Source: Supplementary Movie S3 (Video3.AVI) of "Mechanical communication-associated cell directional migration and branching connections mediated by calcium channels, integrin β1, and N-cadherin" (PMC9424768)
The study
The authors seed primary rat airway smooth muscle (ASM) cells on a Matrigel hydrogel containing 0.5 mg/ml type I collagen, film them by time-lapse, and track them to test which cellular components take part in mechanical communication between distant cells.

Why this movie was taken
It compares cells with and without drugs acting on calcium channels or pumps. Four labelled panels: top left, normal (control; the matching figure says DMSO); top right, 2-APB (100 µM, inhibits the IP3 receptor calcium channel of the endoplasmic reticulum, ER); bottom left, nifedipine (10 µM, inhibits the plasma membrane L-type calcium channel); bottom right, thapsigargin (10 µM, inhibits the ER SERCA calcium pump). The greyscale images appear to be transmitted light, with no fluorescent marker described. Coloured dots and lines are manual ImageJ tracks of individual cells; colours only separate cells. Images every 0.5 h, printed clock 0.0 to 22.0 h, probably ×20 objective; no scale bar.

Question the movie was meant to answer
How do the movement, shape and arrangement of ASM cells on the hydrogel compare across the four conditions over time?

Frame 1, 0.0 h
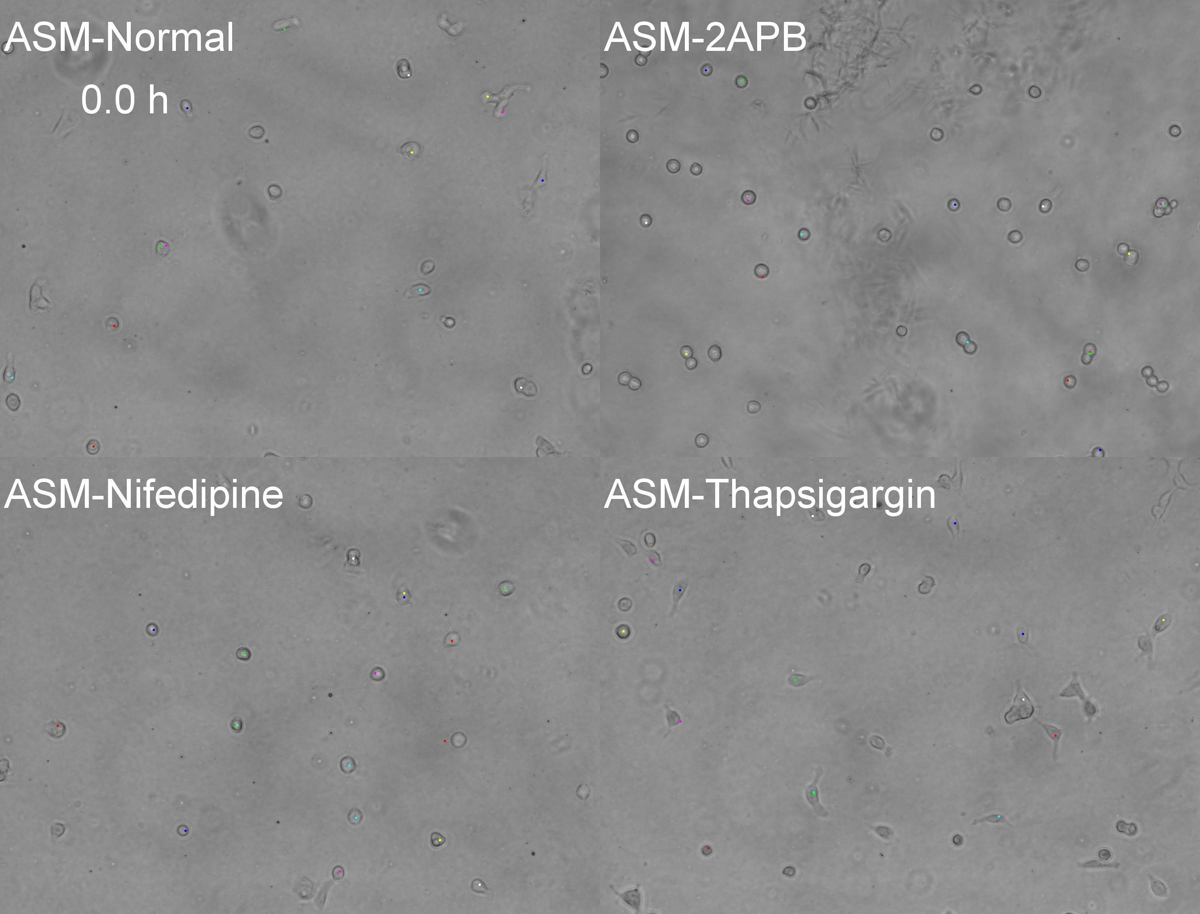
Airway smooth muscle cells are contractile cells that grip matrix through integrins and pull on it with actomyosin. On a soft Matrigel-collagen gel, that pulling can strain the matrix far beyond the cell edge, so a distant neighbour could sense it and extend or migrate toward the source. Calcium helps set the pull: in smooth muscle generally, calcium released through ER IP3 receptors or entering through L-type channels activates calmodulin and myosin light-chain kinase, while SERCA refills the ER. The drugs each hit one of these steps, though 2-APB also affects store-operated entry and some TRP channels, and thapsigargin both empties the store and tends to raise cytosolic calcium at first. Calcium itself is not reported here, only cell behaviour.

The cells are still mostly separate, with no network, but the four populations do not start alike. Control cells are a mix of rounded and a few elongated, spreading ones. Under 2-APB nearly all are smooth spheres, some touching in pairs or small clusters, so they have barely spread. Nifedipine cells are mostly round, with a few protrusions. Many thapsigargin cells are already spindle-shaped or branched, so they have adhered and polarised. These differences may reflect drug action or time since seeding; one frame cannot separate them.

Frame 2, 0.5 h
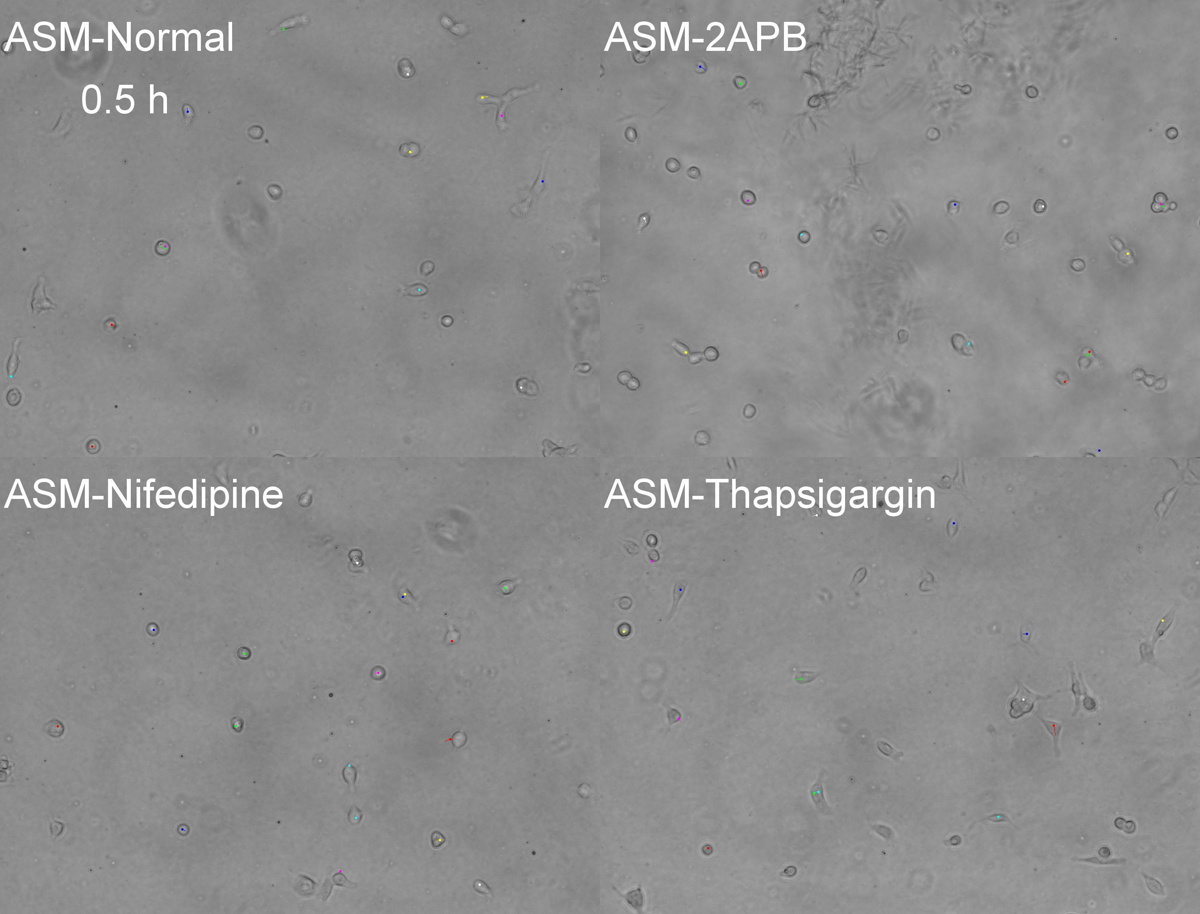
The 2-APB cells are starting to break their round symmetry, so 100 µM of the drug does not prevent early adhesion and polarisation. One cell of a touching pair has elongated, its partner now bridges to a third cell, and an isolated sphere has become a teardrop; several others have lost their crisp round outline, as expected when cells flatten. This weakens the idea that their initial roundness was purely drug action and favours recent seeding. Actin-driven protrusion and new integrin contacts probably do this within the half hour. One large sphere has become two smaller touching cells, which fits division, though a hidden neighbour is possible.

In the control, already polarised cells lengthen, notably the branched one, while many others stay round. Several nifedipine cells put out short protrusions, so blocking L-type entry does not stop this first step. Thapsigargin cells mostly keep their spindle or branched shapes and reshape their processes. Displacements are small and no network has formed in any condition.

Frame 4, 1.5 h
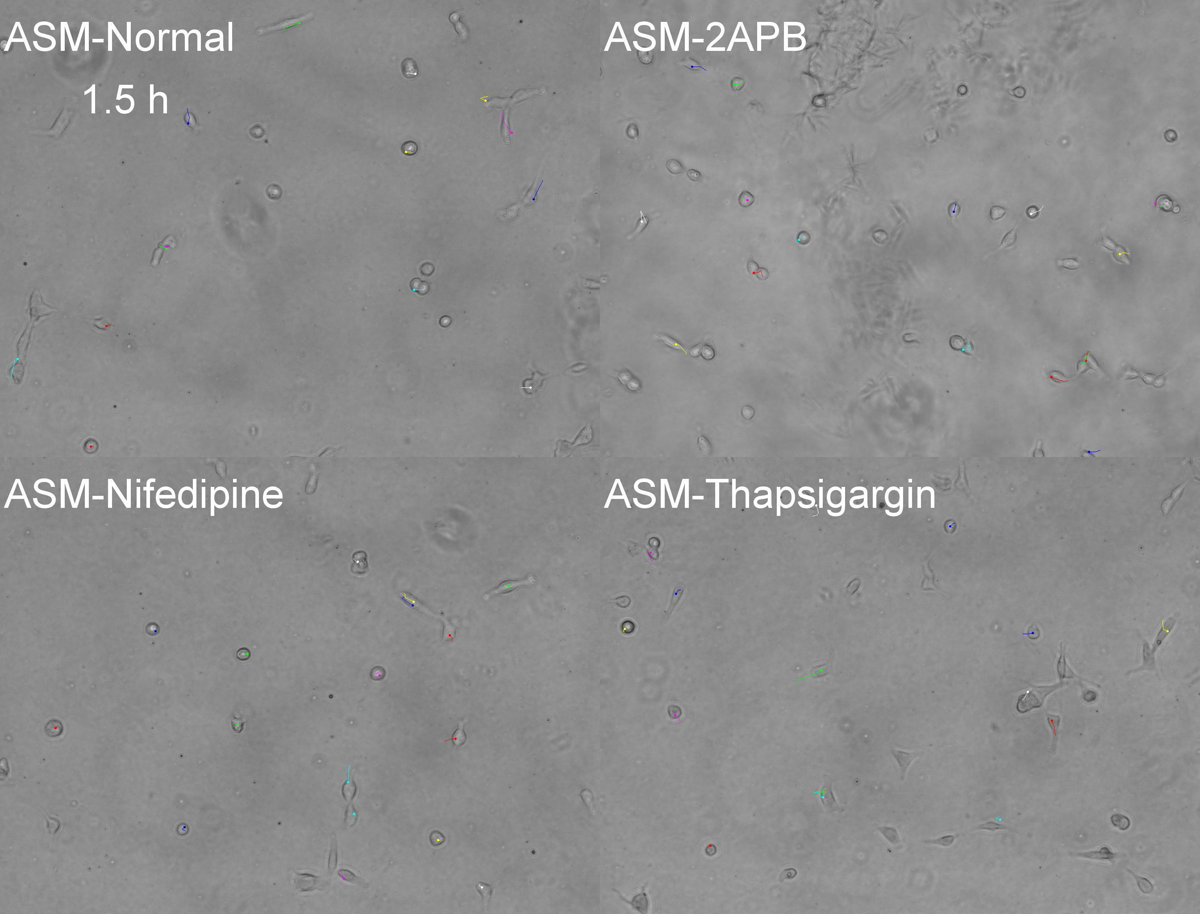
Control and nifedipine cells now begin to link end to end. In the control, a branched cell and the spindle below it extend to meet, making a short chain with the neighbour beneath, and a formerly round cell polarises within half an hour. Under nifedipine, two separated cells bridge their gap with long processes, and two others line up tip to tip, with a third elongating toward them. If the drug is fully active, L-type entry is not needed for these first contacts. Matrix strain could guide such aimed extension, but at this short range chance contact or soluble cues would also fit.

Under 2-APB more cells become teardrops or spindles, yet many stay round, and touching groups mostly date from the start. Thapsigargin cells are mixed: a few retract and round up, but a sphere elongates, another cell spreads into a triangle, and one neighbouring group becomes bridged. Rounding is not drug-specific either: a control spindle has drawn in and become two touching spheres of similar size, as expected if it rounded up to divide.

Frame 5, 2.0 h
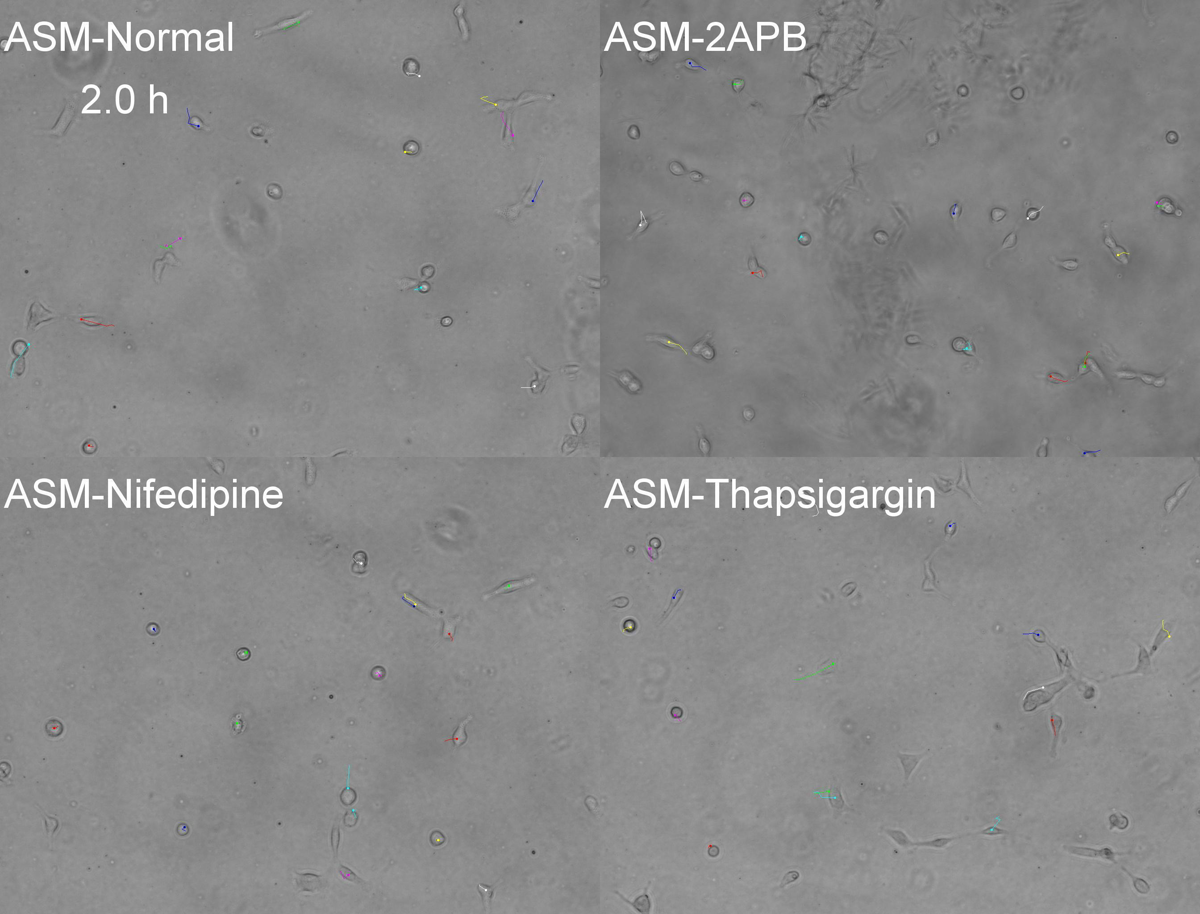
Thapsigargin cells now build connections instead of mainly retracting. Two separate cells and a third beside them form an end-to-end chain, another pair joins through a thin process, and a nearly round cell sends a process to the neighbouring cluster. Blocking SERCA therefore does not stop early protrusion or contact, and the rounding at 1.5 h was not the start of a general collapse. Residual calcium entry or calcium-independent actin protrusion could support this.

Elsewhere, links loosen as cells round up. The middle spindle of the control chain becomes a smooth sphere and draws away from the branched cell above, while the upper cell of a nifedipine pair also becomes a sphere. Rounding for division fits best, because the control cell that became a doublet at 1.5 h rounded in the same way and one of its two cells is already spreading; contraction outpacing young adhesions is the alternative. Meanwhile, other control cells lengthen or branch.

Under 2-APB, one touching group stretches into a spindle-like chain and a nearby cell reaches toward its neighbours, but isolated spheres mostly stay put. Spreading is slow rather than absent, and two hours is too early to rank the drugs.

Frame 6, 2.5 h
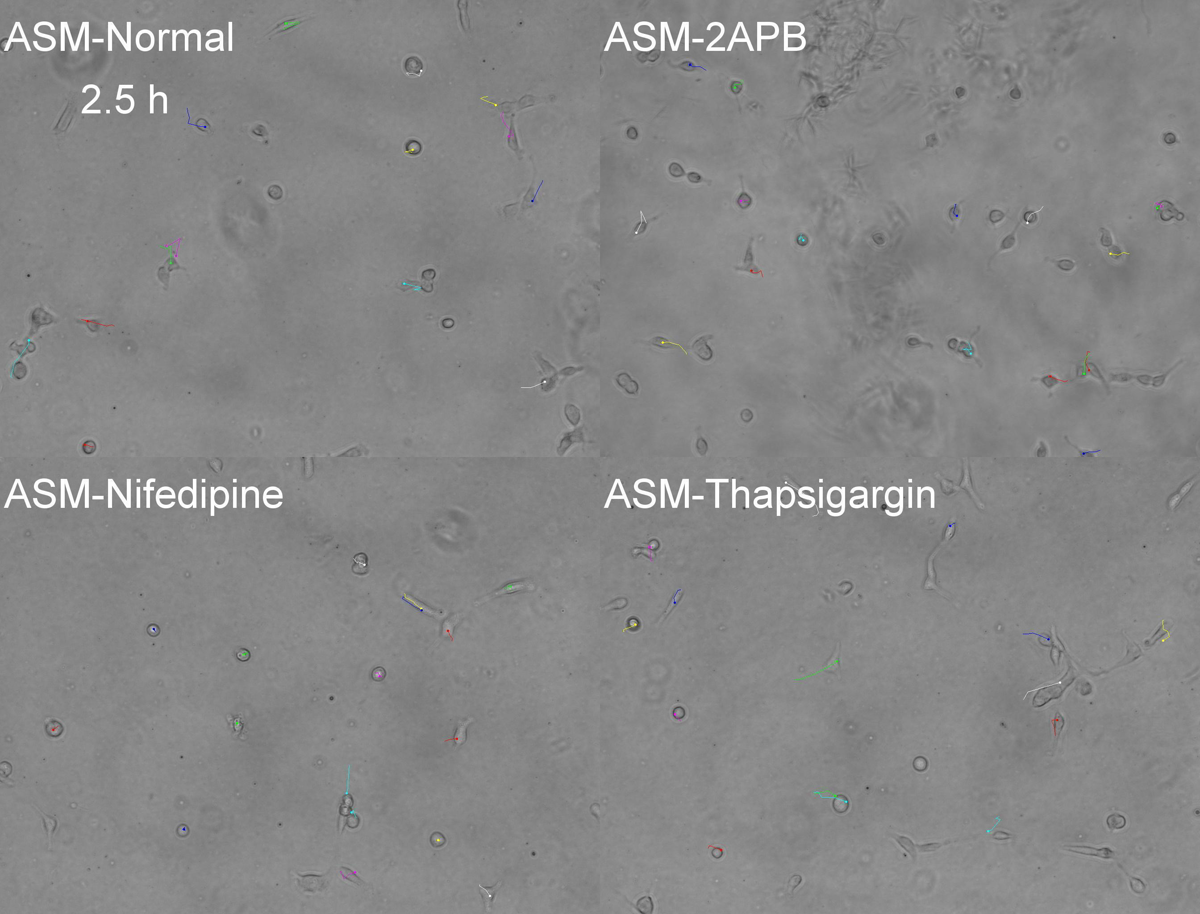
Some of the rounded cells are now dividing, so much of the early loosening looks mitotic rather than tension tearing young adhesions. In the control chain, the sphere seen at 2.0 h has become two small cells that touch the branched cell above and restore the line. Under nifedipine, the rounded upper cell of the pair becomes two small spheres, while a spindle leaves its lower neighbours and comes up against this group. The matching size of each pair and the half-hour change support division, though no nuclear label confirms it.

Under thapsigargin, links that were thin at 2.0 h thicken: the bridge between two cells near the upper edge, and the strand from the large cluster to the neighbouring group. Yet a triangular cell and a spread, tracked cell both round into spheres, and one end of the chain noted at 2.0 h detaches. SERCA block thus still permits long protrusions; the rounding could be preparation for division, contraction or lost adhesion.

Under 2-APB, a formerly smooth sphere grows a thin process, a spindle reaches its rounded neighbour, and another cell extends toward a nearby cluster. Slow polarisation is continuing, though some elongated cells shorten. In the control, a cell elsewhere branches strongly, while most isolated nifedipine spheres barely move.

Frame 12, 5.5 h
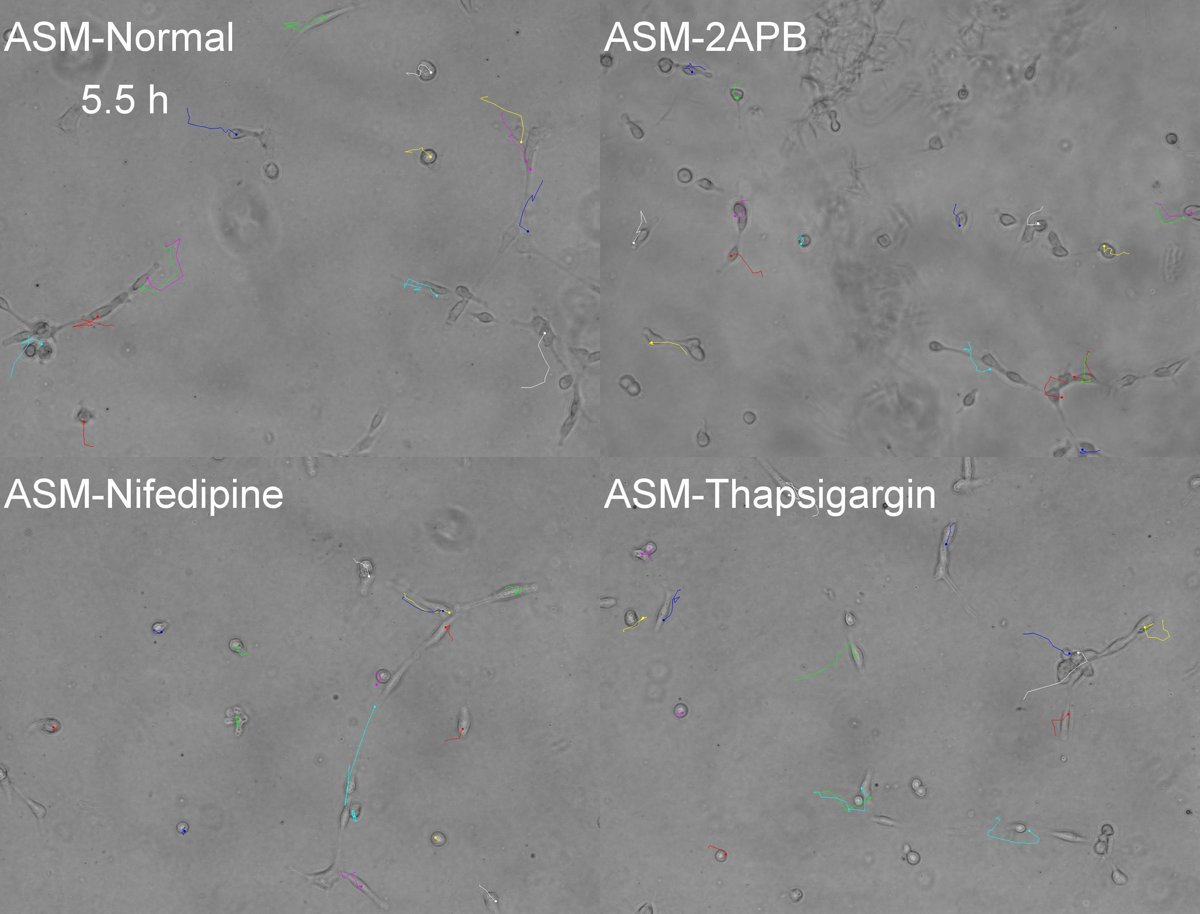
Repeated contacts are now outlasting retraction, so separate groups are becoming aligned multicell chains. In the control, two cells travel down to join a neighbour and the left-hand cluster in one line, while the middle trio unfolds toward the lower-right group. Under nifedipine, a spindle leaves the lower cluster and moves up toward a rounded cell, completing a nearly continuous line to the upper trio. L-type entry thus appears dispensable for this assembly, provided the drug stays active. Such directed, straight paths fit matrix strain guiding cells, though collagen alignment or soluble cues could contribute.

Under 2-APB, a compact group opens by 4.0 h, then bridges to the neighbouring chain by about 5 h. The result is a line of at least seven cells running about two-fifths of the field width, with one weak contact near its right-hand end, and another trio links vertically. Long-range assembly is therefore possible, but many isolated spheres still barely move.

Thapsigargin cells instead mostly draw together locally: the large cluster compacts, its link to the neighbouring cell thickens, and the lower-right chain loses its long connection. Contractility with weaker long-range extension could explain this. One sphere becomes a doublet, suggesting division, so some rounding may have been mitotic.

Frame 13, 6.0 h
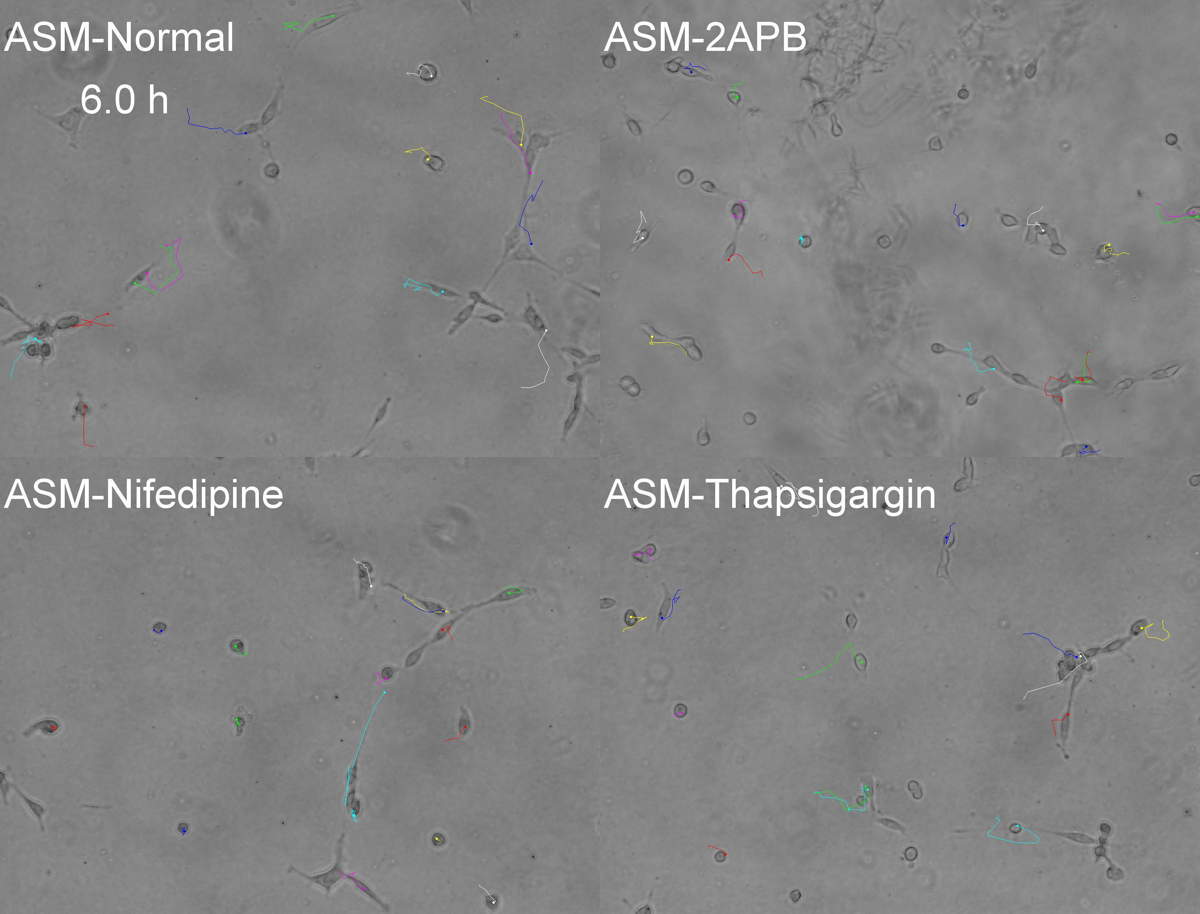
Chains are now both merging and slackening, which shows that contacts are being redistributed through links that are still young. In the control, the lowest cell of the upper-right chain moves down and spreads into a triangular shape, and its process reaches the middle group, joining two assemblies. The left-hand line loosens instead: one cell compacts toward the cluster and the outer cell is left nearly detached.

Under nifedipine, the outer cell of the upper trio points a long process at the neighbouring pair, but its tip still stops short. The line to the lower cells also has an obvious gap, so my earlier "nearly continuous" was generous.

Thapsigargin cells weaken my suggestion of poor long-range extension: a separate spindle now connects to the large cluster, and the lower-right spindle joins its rounded neighbours while sending a long process back toward an isolated sphere. Two other elongated cells round up, so reach and retraction still coexist.

The 2-APB network mostly holds its shape and many spheres barely move; one small group tightens.

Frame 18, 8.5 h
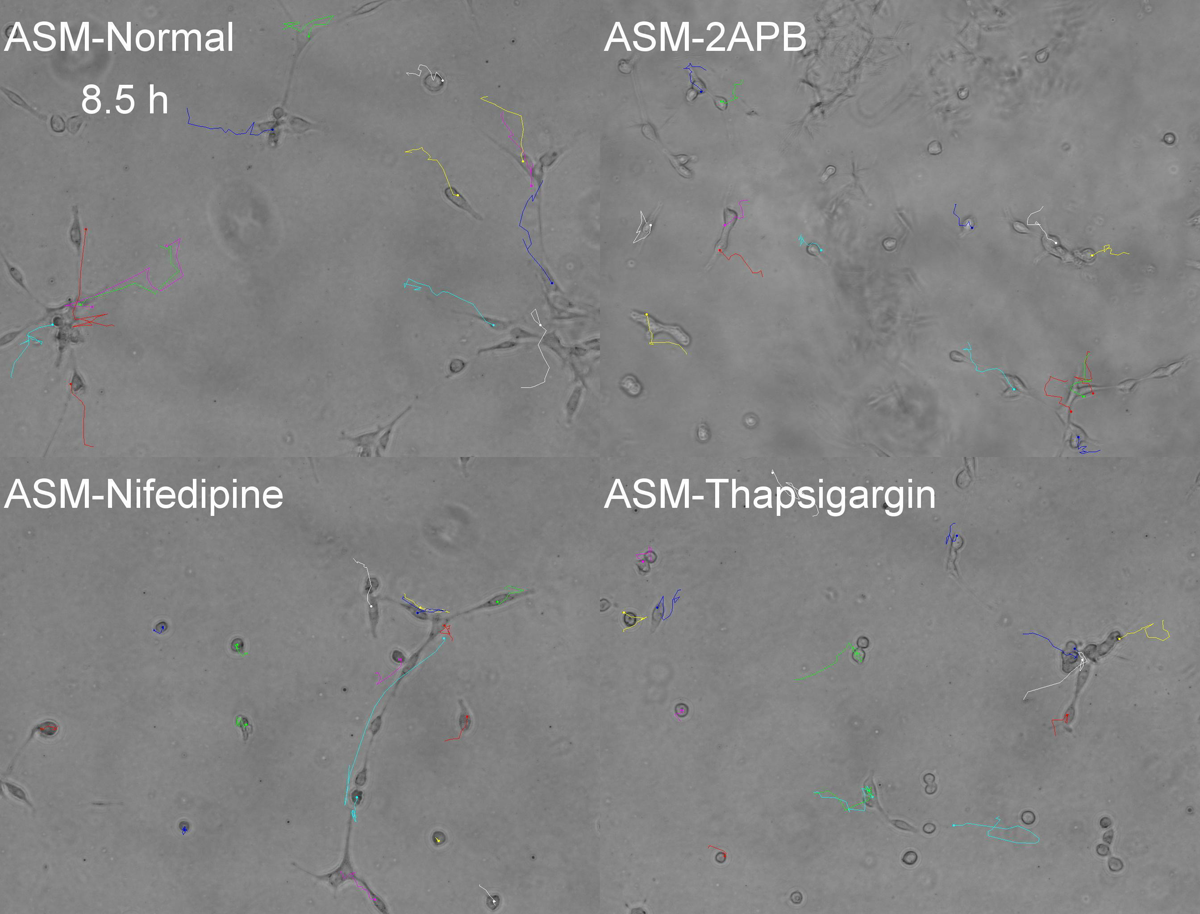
Control cells are now pulling chains into shared hubs, while under thapsigargin cells mostly round up. In the control, the loosened left-hand cells travel back into the cluster, so that detachment was temporary. A cell below moves up and connects, although another walks out the opposite side, and the middle and right-hand groups gather into a star-like hub. A long bridge from this hub to the lower cells is complete by 7.5 h but broken by 8.5 h, with one of its cells now a sphere in the gap. That cell may have let go to divide, or tension may have exceeded adhesion. Above the left-hand cluster, another sphere becomes a doublet, which suggests division.

Under nifedipine, a spindle now occupies the former gap, making one line from the lower group to the upper branch. Long-range assembly thus proceeds in the drug, though isolated spheres barely move.

Under 2-APB, a neighbour joins the right-hand trio. An upper-left spindle sends long, thin processes from both ends, linking a cell above to a pair below, and the round member of that pair becomes a doublet at 7.5 h. Reach is therefore possible here too, but sparse.

Under thapsigargin, the lower-right group loses its long spindle, which rounds up, and becomes a row of near-spheres, while the large cluster tightens. Two separate cells also meet and round up side by side. Persistent rounding fits weakened adhesion or sustained contraction.

